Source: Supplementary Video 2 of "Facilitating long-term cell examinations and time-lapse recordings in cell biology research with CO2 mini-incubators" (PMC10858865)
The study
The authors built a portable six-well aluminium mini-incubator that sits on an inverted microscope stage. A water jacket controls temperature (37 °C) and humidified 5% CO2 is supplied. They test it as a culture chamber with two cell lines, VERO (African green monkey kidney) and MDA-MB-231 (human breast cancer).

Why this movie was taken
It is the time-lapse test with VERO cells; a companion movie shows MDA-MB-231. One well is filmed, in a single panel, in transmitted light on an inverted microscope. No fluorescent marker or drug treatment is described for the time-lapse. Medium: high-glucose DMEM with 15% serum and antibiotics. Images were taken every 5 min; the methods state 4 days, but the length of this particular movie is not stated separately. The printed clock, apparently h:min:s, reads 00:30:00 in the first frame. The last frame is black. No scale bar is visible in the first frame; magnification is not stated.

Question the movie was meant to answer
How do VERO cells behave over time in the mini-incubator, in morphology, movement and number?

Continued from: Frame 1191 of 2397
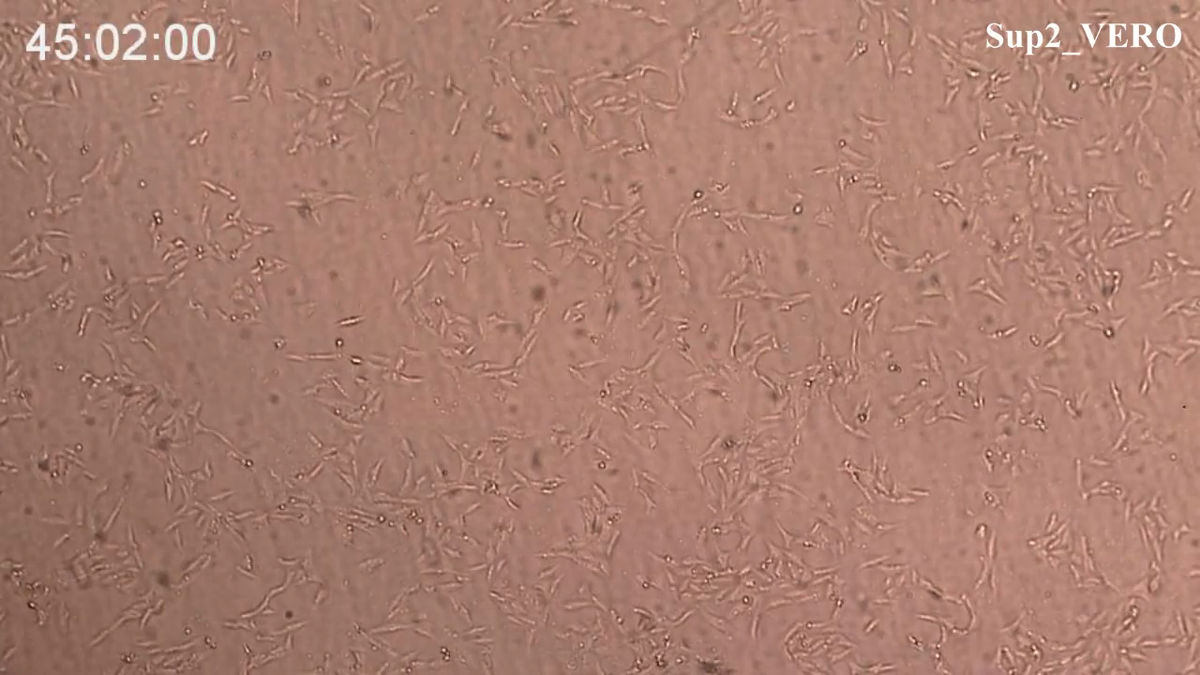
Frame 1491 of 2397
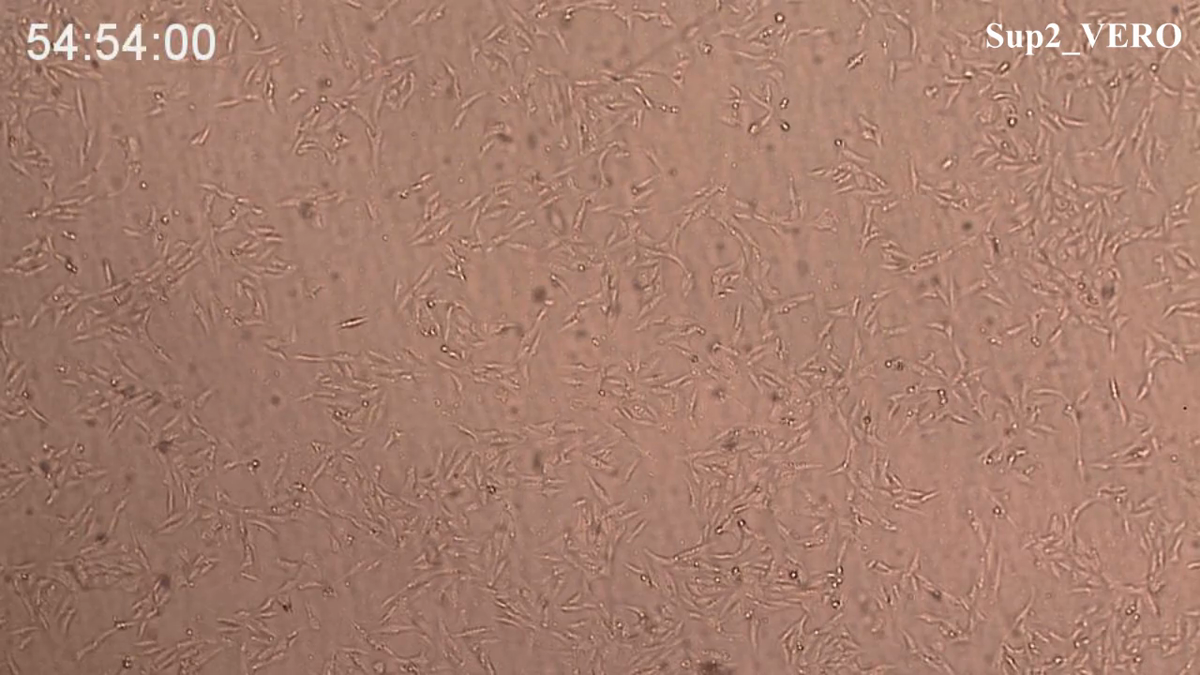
The VERO cells keep multiplying asynchronously, and daughters respread within the network, narrowing the gaps. At the right end of a chain above centre, a dark sphere at 45:02 is a tilted doublet by 46:38, and upright, elongated cells replace it by 48:14. At the chain's left end, another sphere also pairs, then flattens. Farther right, rows of dark, beaded bodies at 49:58 give way to spindles by 51:42, linking the curved file to the group above. Rounding, splitting and respreading within a few hours strengthen the case for division. The upright pair shows that daughters need not stay aligned with their chain; spindle orientation or later crawling could turn them.

The two cells rounding on the left at 45:02 have different outcomes. The oval neighbour has split by 45:18, and its daughters lie flat in line with the chain by about 46:06. The sphere loses its sharp rim, settles against the chain end and becomes a small body below it that is round again at 48:14, with no visible split, so it may have failed to divide or be unhealthy. The triangular cell barely moves, and a rounded doublet right of centre persists for all ten hours, too long for mitosis.

Fresh dark bodies in the small group at the upper right suggest proliferation continues. Cells are visibly denser, yet open substrate remains and no cobblestone sheet has formed.

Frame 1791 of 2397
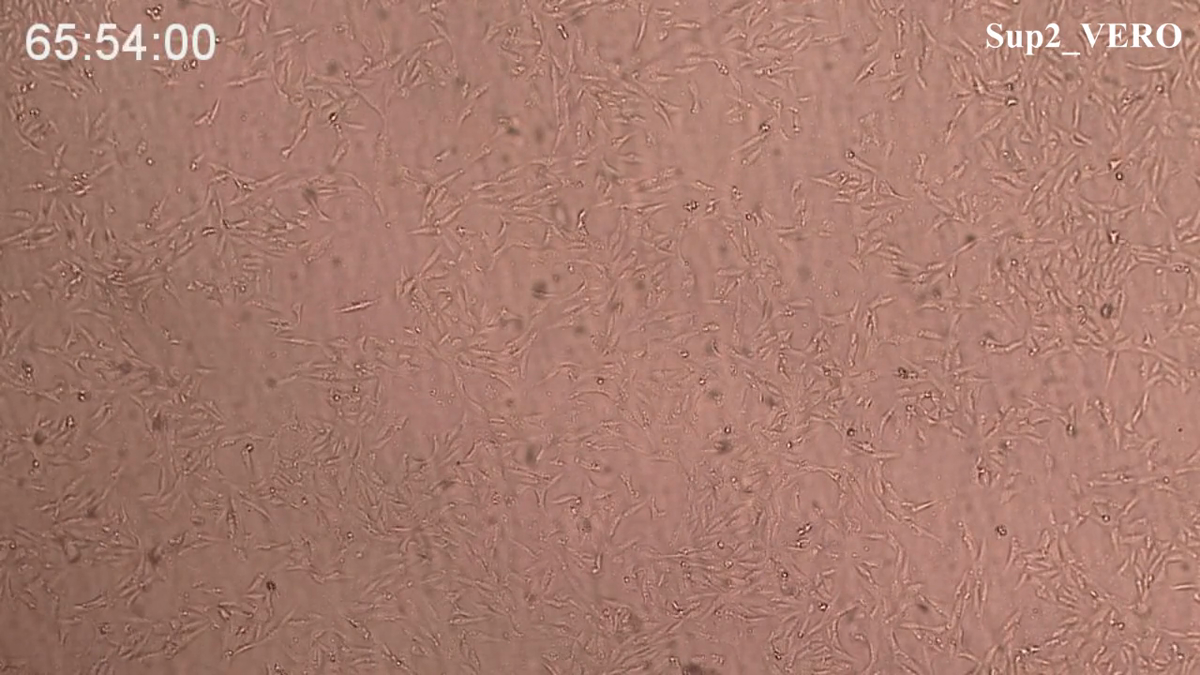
The VERO cells are still dividing asynchronously, and their daughters are joining neighbouring chains into a branching, denser network. Beside the dark clump left of centre, a sphere at 58:06 is a doublet by 58:22; a pale neighbour just below then rounds by 58:54, is a pair by about 59:10, and slender, flat cells occupy the place by 61:34. Two adjacent cells thus round and split within about an hour of each other, then respread on their integrin adhesions. In the cluster just below, several bodies at its lower edge become compact and then flatter, asynchronously.

Not every rounding ends in division: in the open area farther left, a large pale cell contracts to a bright body at about 56:00, then flattens again by 56:46 with no visible split. It remains as a faint, thin cell at and after 58:22, so it did not detach. A failed division or a non-mitotic contraction could both explain this.

The solitary spindle beside the gap barely moves for eleven hours, showing that free space alone does not make a cell travel.

Between 63:34 and 64:34 the clock skips and cells and dirt turn together, again suggesting the dish was moved; the accompanying tint change cannot be read as a pH change. Open substrate remains, without a cobblestone sheet.

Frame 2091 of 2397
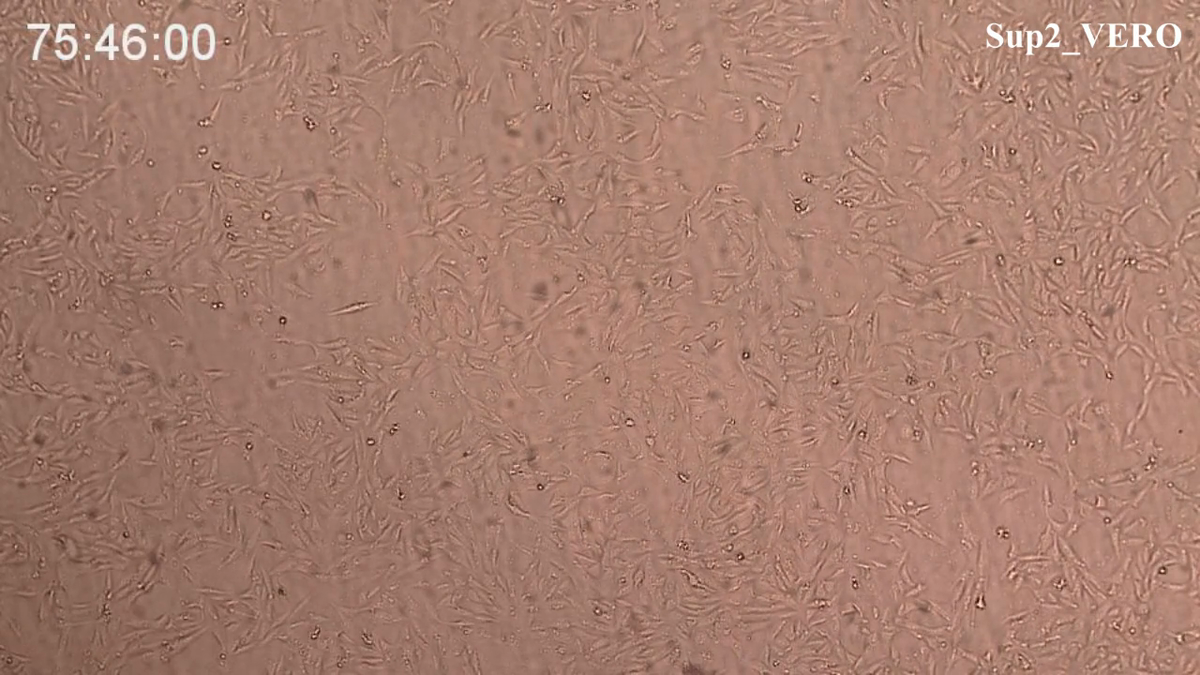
The VERO cells are still cycling, and rounded cells are now scattered through more of the network, including the left side, while the gaps narrow further. In the dense group at the right, a compact doublet appears among flat cells at 67:30, and only flat cells occupy its place by 69:06. Above it, a dark sphere at 72:34 becomes a small cluster of bodies by 74:10 and flatter cells by 75:46. Both fit mitosis and daughter respreading. Crowded neighbours evidently do not yet stop cells from rounding here, so contact inhibition, probably through cadherin and YAP signalling, is at most partial.

The larger number of round cells at 75:46 need not mean faster division, because death or delayed mitosis also accumulates them. One compact cell in this group stays round from 70:50 to 75:46, long for normal mitosis, and a rounded clump below persists for all ten hours. The solitary left-hand spindle still barely moves. Cells remain elongated, with open substrate and no cobblestone sheet.

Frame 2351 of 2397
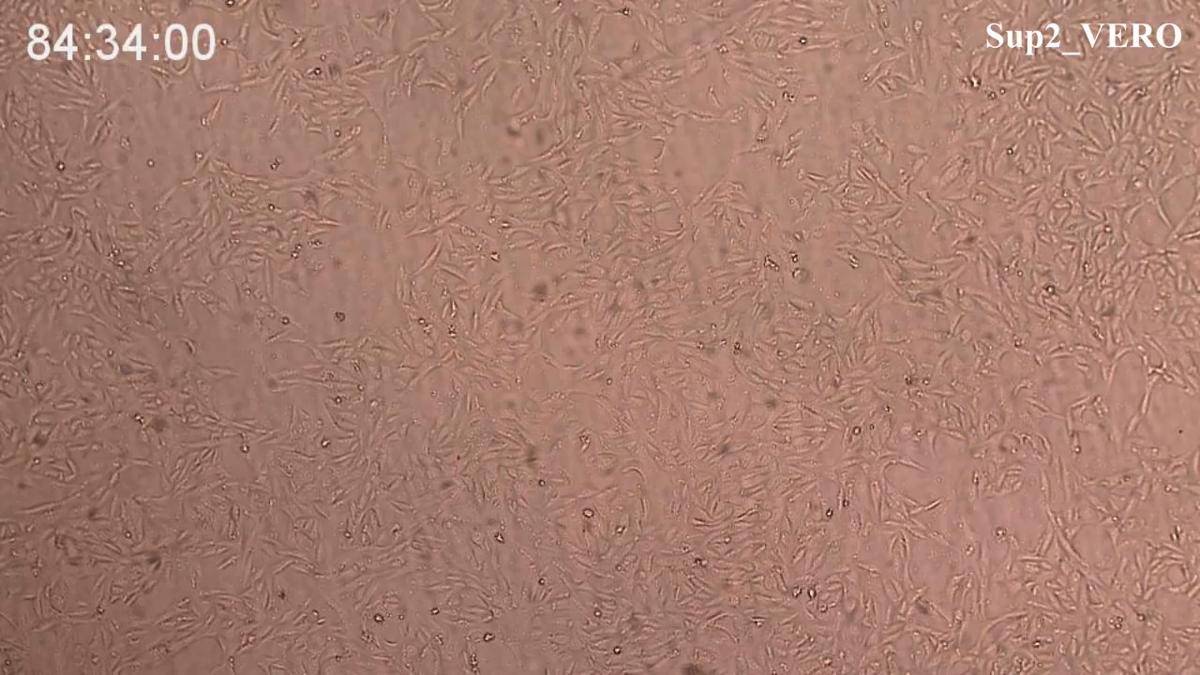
The VERO cells are still dividing asynchronously, and their daughters keep settling into an increasingly crowded network of spindles. In the lower right, three neighbours divide in turn: a cell that has pulled in to an oval at 80:10 splits by 80:34 and is flat by about 81:20; the flat cell beside it is a sphere from 80:42 and splits by about 81:40; and a third, just above, rounds by 81:30 and pairs by about 82:00. Flatter cells occupy all three places by 83:06, fitting mitosis followed by integrin-based respreading. At the edge of a gap right of centre, a sphere at 83:06 is a doublet by 83:38 and small bodies at 84:34, and a nearby spindle rounds and pairs; respreading has yet to be seen there.

The long-immobile solitary spindle on the left keeps its shape until 79:38, then collapses to a compact body by 79:54 and is still rounded at 84:34 without a clear split. Such fast rounding could be mitotic entry, but staying round for almost five hours suggests mitotic arrest or death more than normal division. In the right-hand group, a dark round cell and a rounded clump also persist throughout, so they cannot count as new divisions.

Gaps narrow only gradually, and the cells have not formed a cobblestone sheet.

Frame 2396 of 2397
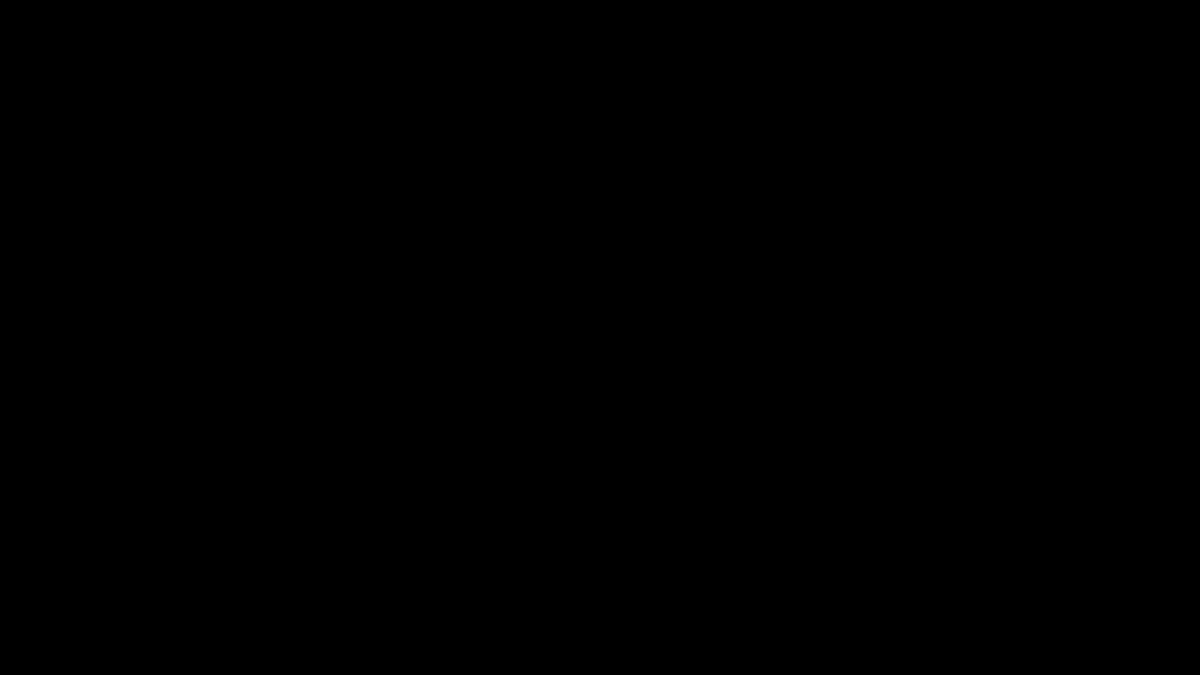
The VERO cells are still entering mitosis when the recording ends: the final frame is black, which says nothing about the cells, and the last visible time is 85:54. In the left-hand network, below the dark clump, a slender cell at 84:34 is a compact body by 84:50, looks paired by 85:14 and is a clearer doublet by 85:30. Higher in the same network, another cell pulls in from about 85:00, is round by 85:22 and is replaced by smaller fragments of outline by 85:38, probably two daughters. Rounding to pairing within about 40 minutes fits spindle assembly and actomyosin-ring cytokinesis, as in earlier cases, though chromosomes are unresolved and respreading is not seen. Near the left edge, another cell is a dark sphere by 85:46, perhaps just entering division. Most neighbours keep their places.

Over about 85 hours, the cells spread, moved modestly and became much denser, mainly through asynchronous division, so the mini-incubator sustained growth. Some open substrate and elongated shapes remain, without a cobblestone sheet; persistent round cells suggest some arrest or death.

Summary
VERO cells grow only when anchored: integrins grip adsorbed serum proteins, actin spreads and moves the cell, and a dividing cell rounds up, splits and re-attaches. At 00:30 most cells were round and scattered. Many were drawn out by 02:06, and most by about 03:50. A few spread cells already rounded, paired and respread between about 02:20 and 10:30, so division did not wait for a long post-seeding lag, but by 22:56 the culture was only modestly denser. Asynchronous division then recurred: a cell typically went from round to paired in about 15–40 minutes, daughters flattened over the next one to two hours, and many joined neighbours in chains. These chains had thickened by 42:56 and formed a branching network by 65:54. Cells were still rounding and pairing up to 85:54, the last visible time; the closing black frame carries no biology. Crawling was modest, and whole-field turns at the clock gaps were dish displacements. Some cells stayed round for many hours, and at least one rounded and flattened again without visibly dividing. Gaps narrowed, but no cobblestone sheet formed.

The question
The movie answers this partly: clearly for morphology, roughly for number, and weakly for movement. Cells changed from round (frame 1) to spindle-shaped or angular (frame 301) and remained mostly elongated. They became much denser (frames 581, 1181 and 1791), with division sequences in every long interval supporting proliferation as the main cause. Rough counts by eye in one central patch, followed through the dish displacements, give about 35 cells at 03:50, 45 at 22:56 and 80 at 43:04; later cells are too crowded to count this way, so no reliable doubling time follows. Most cells reshaped and crawled locally, but speeds need tracking corrected for dish displacement. The mini-incubator sustained attachment and division for about 85 hours; without a conventional-incubator control, normal growth rate cannot be judged.

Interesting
First, some round cells and doublets persist for ten hours or more beside dividing neighbours. They could be dead, poorly attached, or arrested in mitosis or cytokinesis. Persistence is certain; the cause is not. Live imaging with a DNA dye, a caspase reporter and a membrane-permeability dye would separate these.

Second, cells form chains of spindles, several daughters respread within their chain, and neighbours sometimes divide one after another within about one to two hours, as in a right-hand chain at 35:20–36:20 and a lower-right group at 80:10–82:00. Shared ancestry could explain the timing; remaining adhesions, cadherin contact or low density could guide the chains, and high serum may favour elongation. I am fairly sure of the pattern, unsure of the mechanism. Track lineages, stain cadherin and paxillin, vary density and serum, and continue to confluence.

Third, a solitary spindle on the left barely moved for many hours despite free space, then collapsed to a compact body between 79:38 and 79:54 and was still round at 85:54. It may have been quiescent or damaged before late, abnormal mitosis or death. Its stillness and sudden rounding are clear, its fate uncertain. A FUCCI cell-cycle reporter with a death dye would test this across many isolated cells.

